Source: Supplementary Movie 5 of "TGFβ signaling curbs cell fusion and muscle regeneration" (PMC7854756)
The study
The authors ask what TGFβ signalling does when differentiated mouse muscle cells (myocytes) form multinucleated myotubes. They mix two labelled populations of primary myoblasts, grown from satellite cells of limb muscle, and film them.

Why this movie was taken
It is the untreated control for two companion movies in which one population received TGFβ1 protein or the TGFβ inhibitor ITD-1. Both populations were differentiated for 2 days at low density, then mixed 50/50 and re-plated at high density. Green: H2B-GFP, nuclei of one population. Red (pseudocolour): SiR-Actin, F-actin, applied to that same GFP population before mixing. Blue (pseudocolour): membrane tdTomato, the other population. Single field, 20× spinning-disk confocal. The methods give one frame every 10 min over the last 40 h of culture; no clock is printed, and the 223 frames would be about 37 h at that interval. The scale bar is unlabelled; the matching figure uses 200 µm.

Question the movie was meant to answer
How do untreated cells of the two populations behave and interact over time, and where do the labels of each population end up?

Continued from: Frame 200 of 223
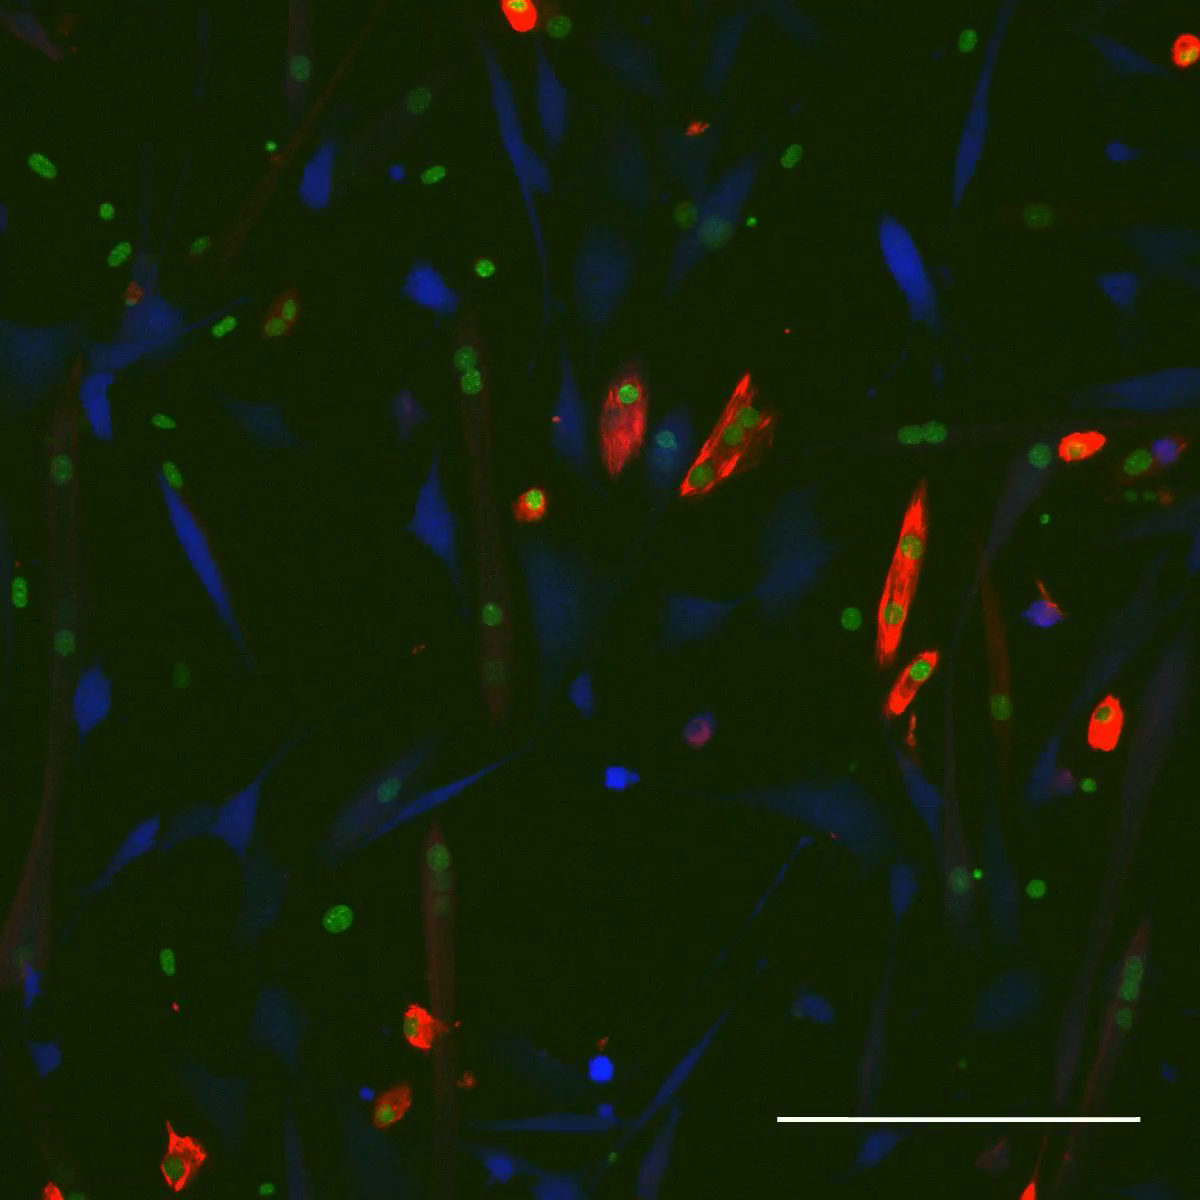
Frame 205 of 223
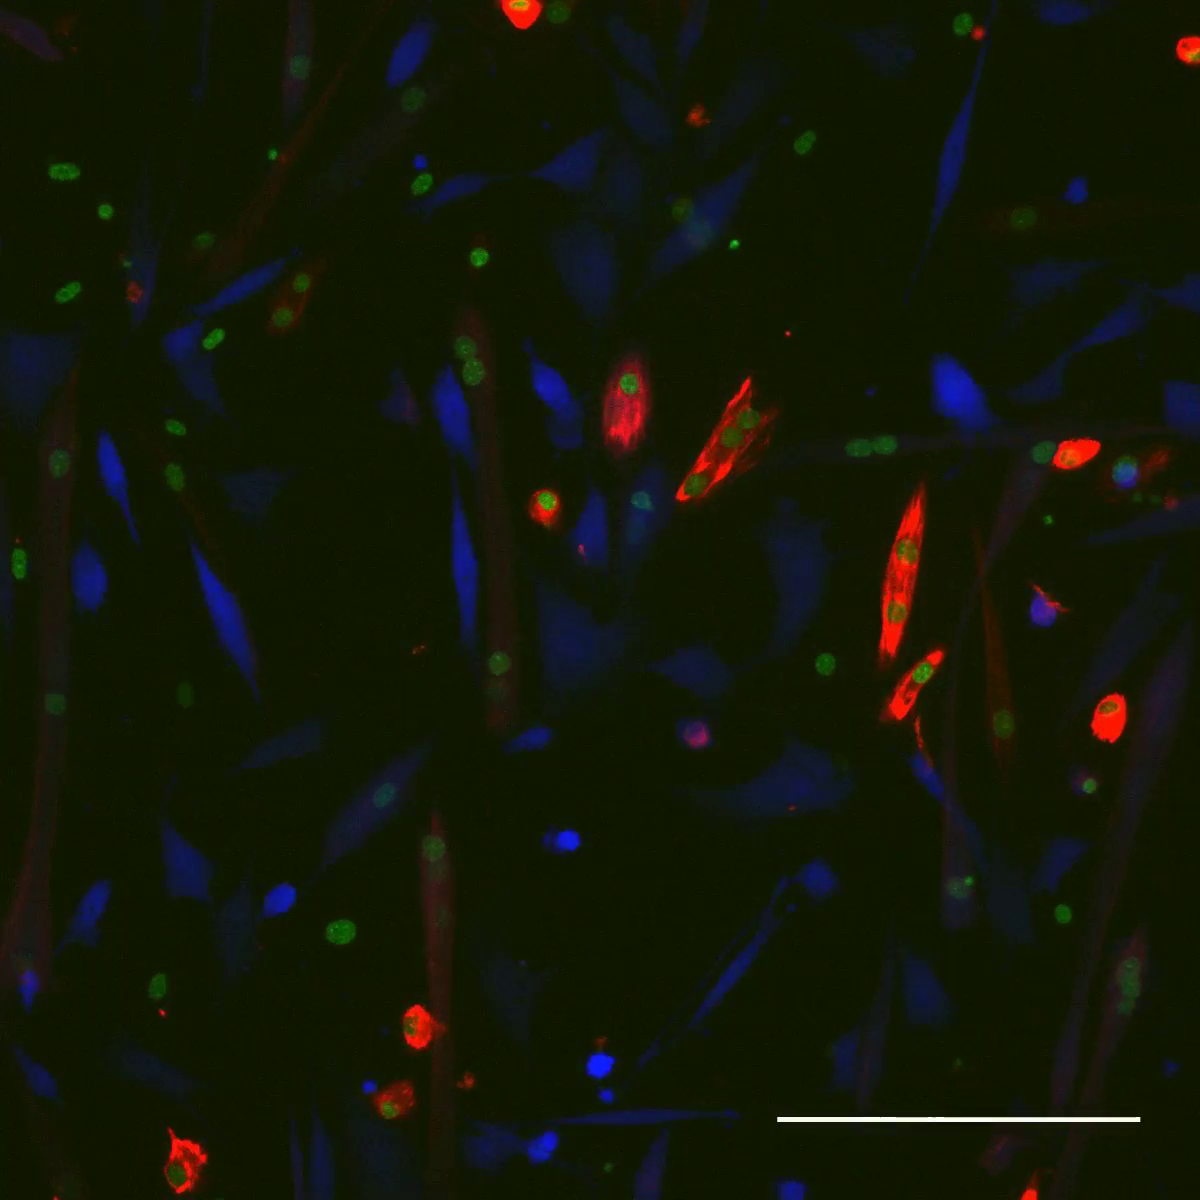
Myonuclei keep moving inside the elongated cells, and the movement reverses. In the old dim spindle, the lower H2B-GFP nucleus first moves about 20 µm up, then about 45 µm down within half an hour, ending beside the faint GFP signal. That signal persists, supporting a fourth nucleus. In the long, faint spindle near the left edge, two nuclei spread from roughly 95 to 135 µm apart, while to the right of the central cluster a pair glides together along a thin process. Switching between opposing microtubule motors could explain both transport and reversal.

The left-of-centre hybrid passes a useful test: its brighter tdTomato neighbour migrates away, but the GFP nucleus stays within tdTomato signal, so that neighbour was not creating the overlap. The central hybrid slips out from between the actin-rich cells with its nucleus and without clear further mixing. Beside it, a tdTomato cell carries a SiR-Actin speck, probably attached or engulfed debris. The bright binucleate spindle remains unmixed.

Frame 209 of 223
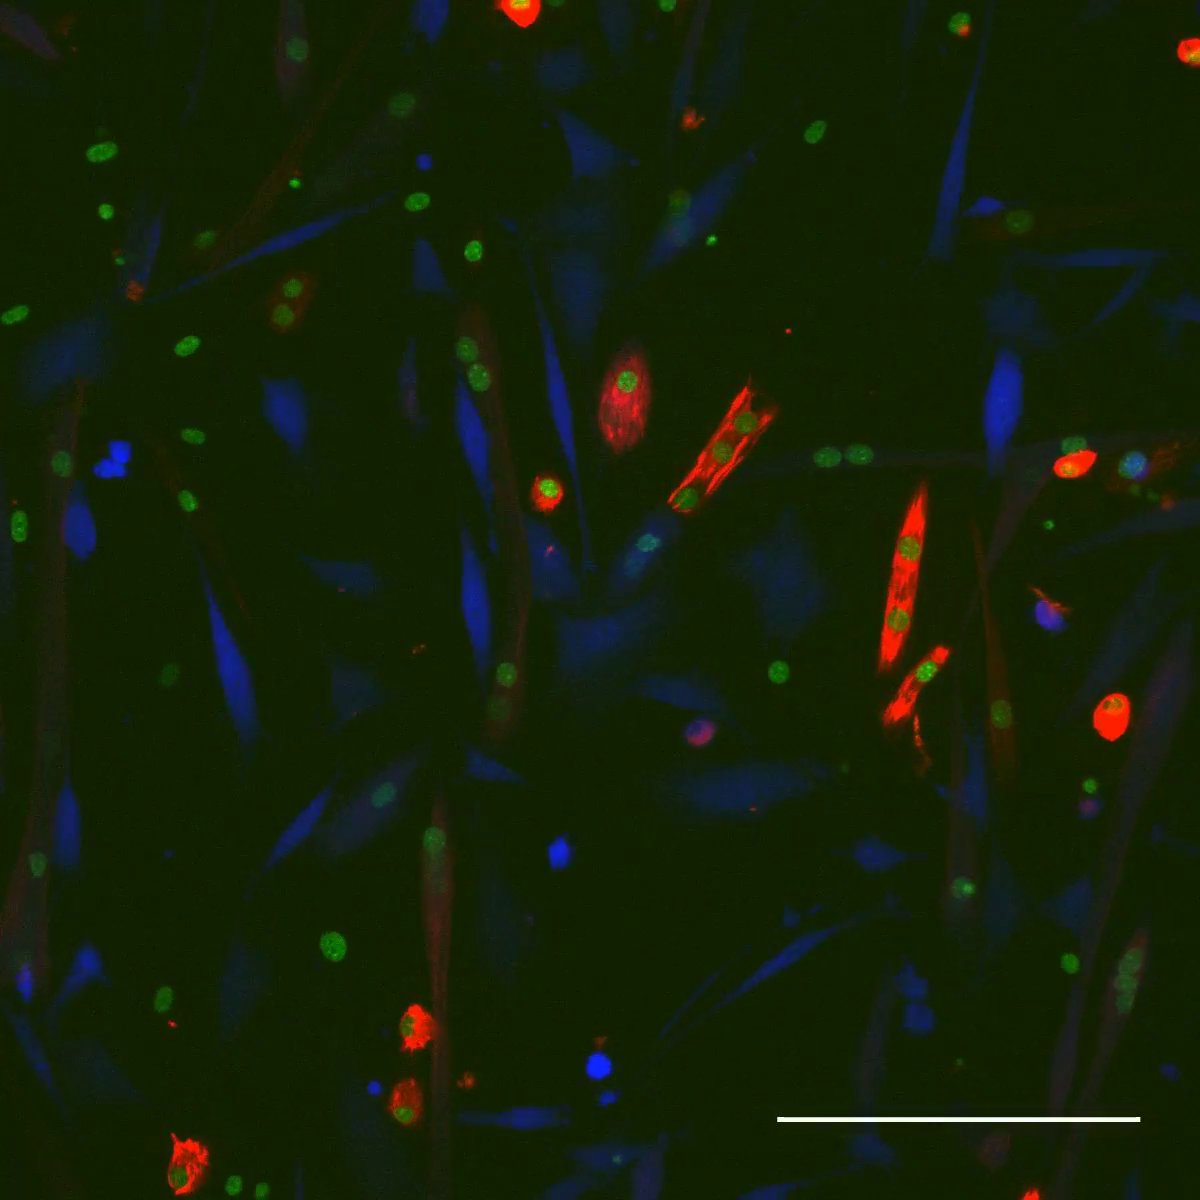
Two myotube-like hybrids are probably merging with each other. The leading syncytium's upper end had stopped just short of the thin process that runs right of the central cluster; tdTomato now bridges the gap, fades in the syncytium's end and rises in the process beyond, as expected if membrane label is shared. Its upper H2B-GFP nucleus moves into the junction, and a much fainter one appears behind it.

The tdTomato population is still dividing. Beside the long spindle near the left edge, one elongated cell rounds up within about 10 min, then becomes a doublet by about 30 min. Toward the lower right, a second cell follows almost the same course. Both fit mitotic rounding and division, so some cells are still proliferating rather than committing to fusion.

In that left spindle, the lower nucleus slides about 90 µm toward the lower end in 40 min, mostly in the second half, while the upper one stays put. Such selective movement fits motor-driven transport in shared cytoplasm. In the central actin-rich myotube-like cell, three nuclei become more evenly spaced in line between SiR-Actin cables.

The left-of-centre and central hybrids keep their nuclei, and the bright binucleate spindle remains unmixed.

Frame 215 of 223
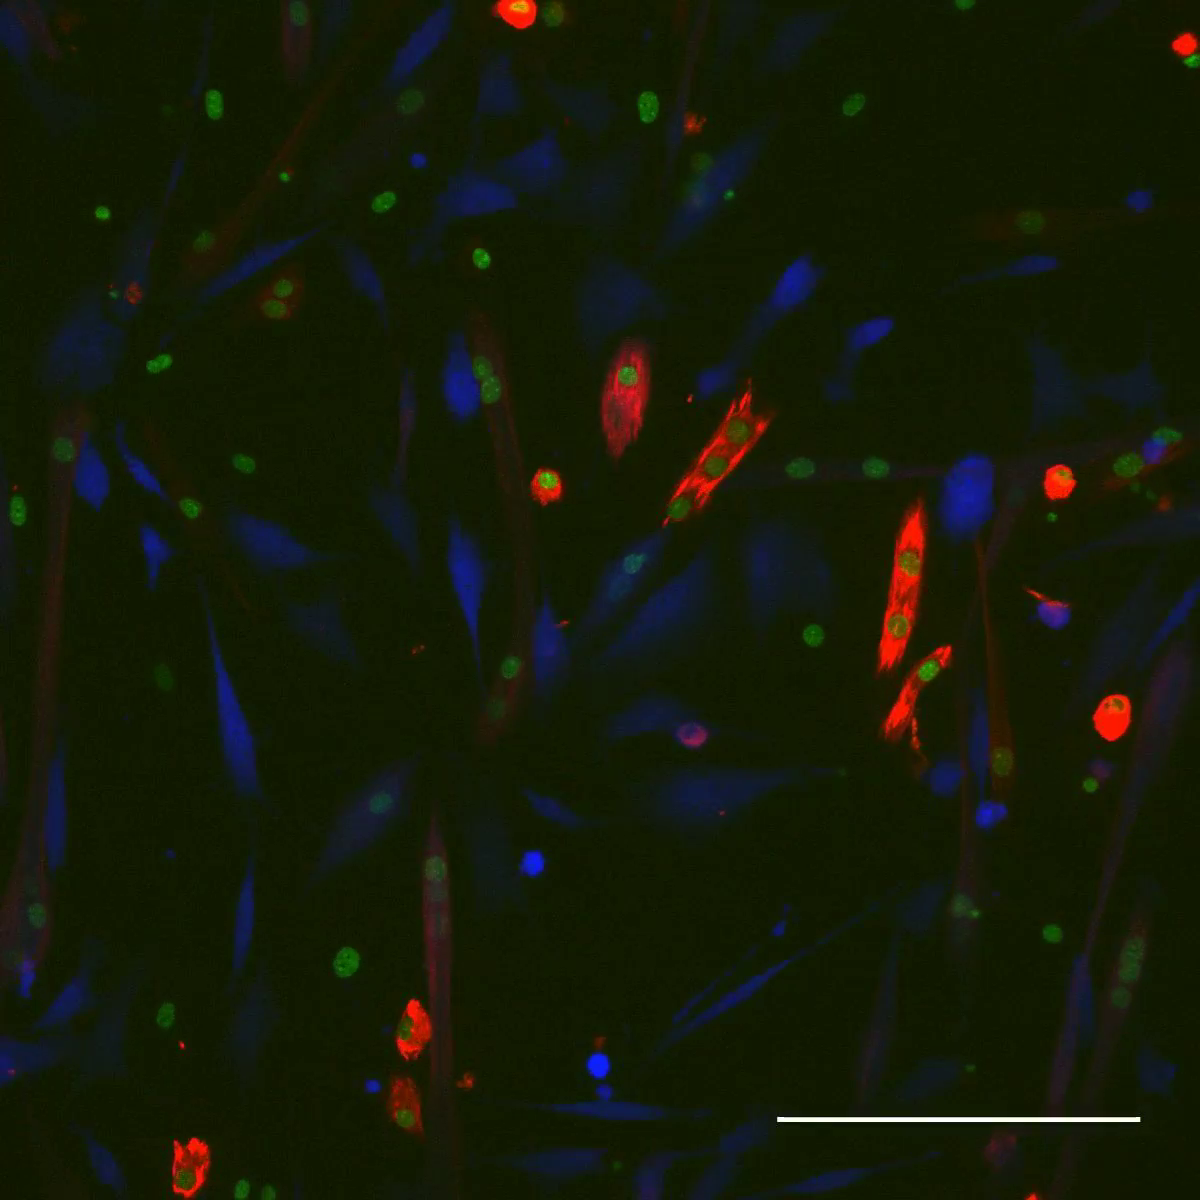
The newly joined hybrids now share a nucleus. The leading syncytium's upper H2B-GFP nucleus passes through the junction and runs on along the right-hand arm of the thin process, roughly 60 µm in about 50 min, always within the tdTomato outline. A nucleus crossing from one tube into the other is good evidence that they are continuous. In the left-hand arm, the paired nuclei stay close for about 40 min, then separate from roughly 18 to 42 µm apart in the next 20 min, suggesting motors pulling in opposite directions. In the long left spindle, the lower nucleus moves almost another 30 µm toward its end.

The single tdTomato cells are still highly motile. One travels about 130 µm in an hour and extends a leading process close to the central actin-rich cell's upper tip. Another shortens, broadens and comes to lie across the thin process; this may be contact or simple crossing, and fusion is not evident. The left tdTomato doublet spreads into separate cells, supporting division.

The left-of-centre and central hybrids keep their nuclei, and the bright binucleate spindle remains unmixed.

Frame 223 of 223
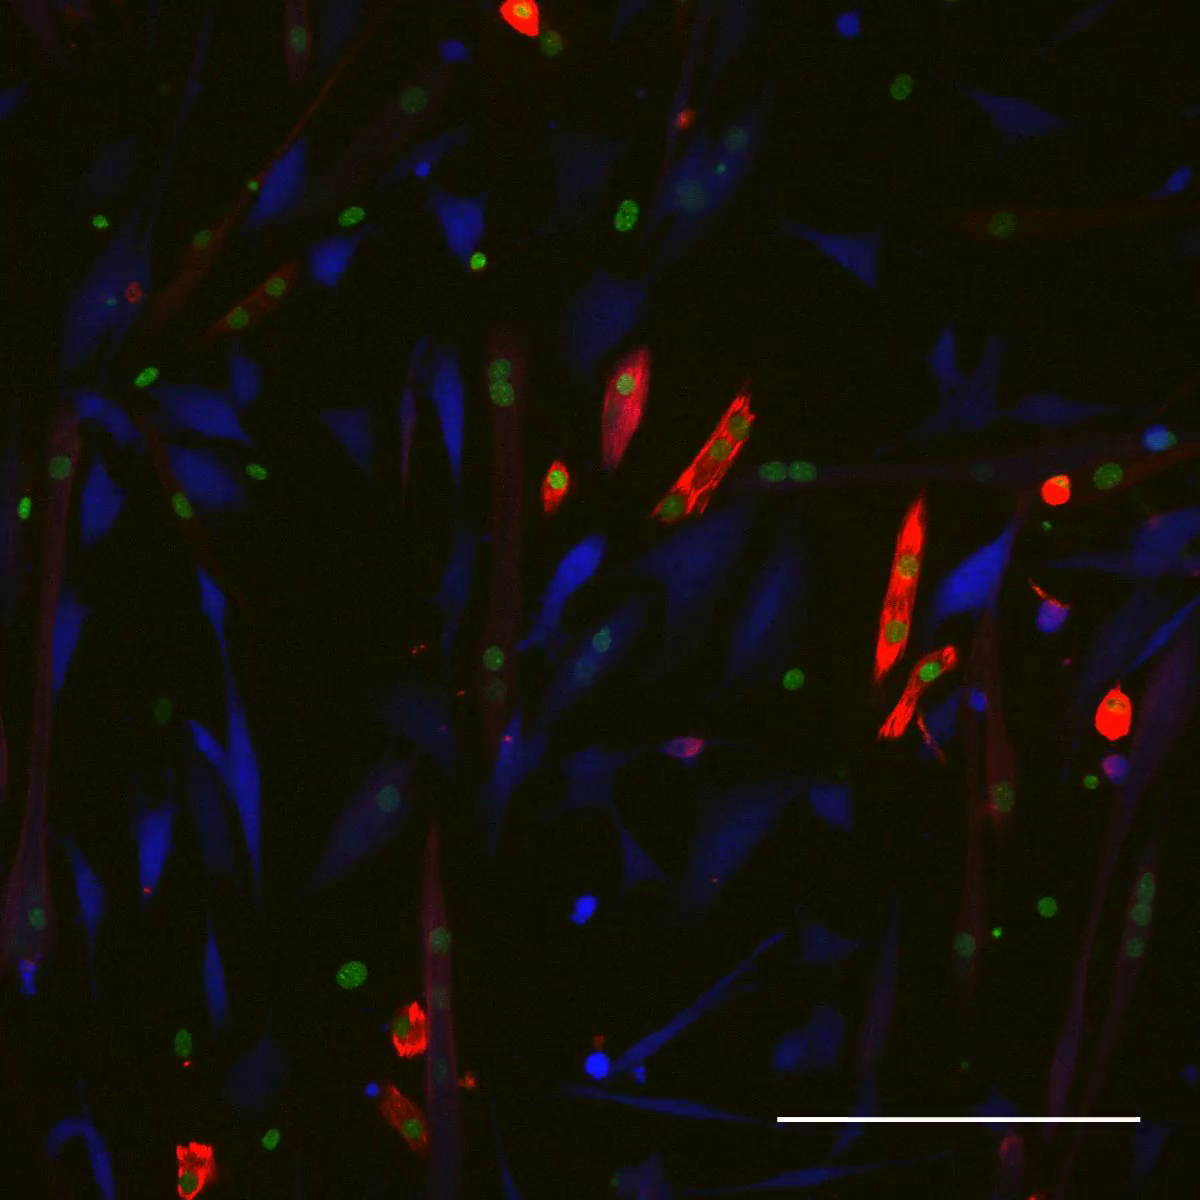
The culture ends with only part of the two populations mixed. Contact still often fails: one tdTomato cell migrates about 200 µm in 80 min, squeezing between the central actin-rich myotube-like cell and its oval neighbour, and leaves without visible SiR-Actin or nuclear transfer. The tdTomato cell that crossed the thin process also elongates and moves off it, so that was crossing, not fusion.

In that process, the paired H2B-GFP nuclei re-converge steadily from about 41 to 17 µm, both shifting the same way with the trailing one faster, supporting motor-driven transport. The junction with the leading syncytium broadens and stays continuous, so the structure now looks like one branched mixed myotube. A small binucleate cell at upper left stretches into a spindle as its nuclei separate.

The left-of-centre and central hybrids keep their nuclei, as does the mixed spindle at the bottom. Fainter nuclei sit beside bright ones in the bottom spindle and at the junction, possibly tdTomato-population nuclei importing H2B-GFP made in shared cytoplasm, though focus could also dim them. The bright binucleate spindle remains unmixed to the end, so untreated fusion is selective and incomplete here.

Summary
Primary mouse myocytes build myotubes by attaching, polarising, testing contacts and sometimes merging membranes, after which they share cytoplasm and move nuclei within it. Assuming 10 min per frame, mostly rounded or short cells re-attached and spread over the first 4 h, and the GFP population polarised and began aligning by about 7 h. Many contacts broke without label mixing.

Fusion between populations started early and continued. One cell was mixed at the start; probable fusions followed at about 3 h (top edge) and 4–7 h (the actin-streak cell). The clearest came at 13.7 h, when tdTomato spread and diluted within 10 min across a small actin-rich cell and its partner. This leading syncytium took in a second H2B-GFP nucleus at about 26 h and joined another hybrid end to side at about 34 h. Similar merging occurred left of centre and toward the bottom right at 30–32 h, and stepwise at the left edge at 28–32 h. Nuclei inside these cells ran, gathered and reversed, consistent with motor-driven transport. Meanwhile some tdTomato cells divided, from the first half hour to about 35 h, and several actin-rich cells collapsed or fragmented.

By 37 h long multinucleated cells, many of them mixed, lay among many single cells, and one actin-bright binucleate spindle was still unmixed.

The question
The movie answers this largely. Untreated cells of both populations migrate, touch repeatedly and mix selectively. By the end about a third of the visible H2B-GFP nuclei lie inside tdTomato outlines and the rest in unmixed GFP-population cells; SiR-Actin stays bright mainly in compact unmixed cells, is faint in most long myotubes and hybrids, and appears as specks in some tdTomato cells. Most single tdTomato cells show no GFP nucleus.

Frame 1 shows the largely separate start, frame 50 contacts without mixing, frames 82–98 the leading fusion, frames 158–165 its second nucleus, frames 183–191 further fusions, and frames 205–223 the joining of two hybrids. Overlap, uptake and free-probe transfer limit certainty, same-population fusion is hard to read, and this control alone cannot show TGFβ's effect.

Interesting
Fusion looks switch-like: contact can last more than 5 h with labels separate, then tdTomato spreads over the partner within about 10 min. Contact may be cheap and pore opening the limiting step. I am fairly sure of the timing, not of what triggers it. Filming the same pairs each minute with a cytoplasmic dye and a Myomaker or Myomerger reporter would test it.

Strong SiR-Actin often goes with failure to mix: the bright binucleate spindle stays unmixed for 37 h, while long myotubes are dim. It is not absolute, since one actin-bright cell in the central cluster probably fused. Stabilised cortical actin or the probe itself might hinder fusion, but dilution by spreading or fusion could create the same pattern. I am moderately sure of the association, not the cause. Lifeact and a SiR-Actin dose series would test it.

Fainter GFP nuclei appear beside brighter ones in some mixed cells, such as the bottom spindle. Resident tdTomato-population nuclei may import H2B-GFP made in shared cytoplasm; defocus is an alternative. Confidence is low to moderate. EdU-prelabelling the tdTomato population, with z-stacks, would identify them.

Some tdTomato cells divide late, despite two days of differentiation before mixing. They could be reserve cells, undifferentiated myoblasts or contaminating fibroblasts. I am fairly sure of division, unsure of identity. Back-tracking divided cells, then staining for Pax7, MyoD, myogenin and PDGFRα, would distinguish these.

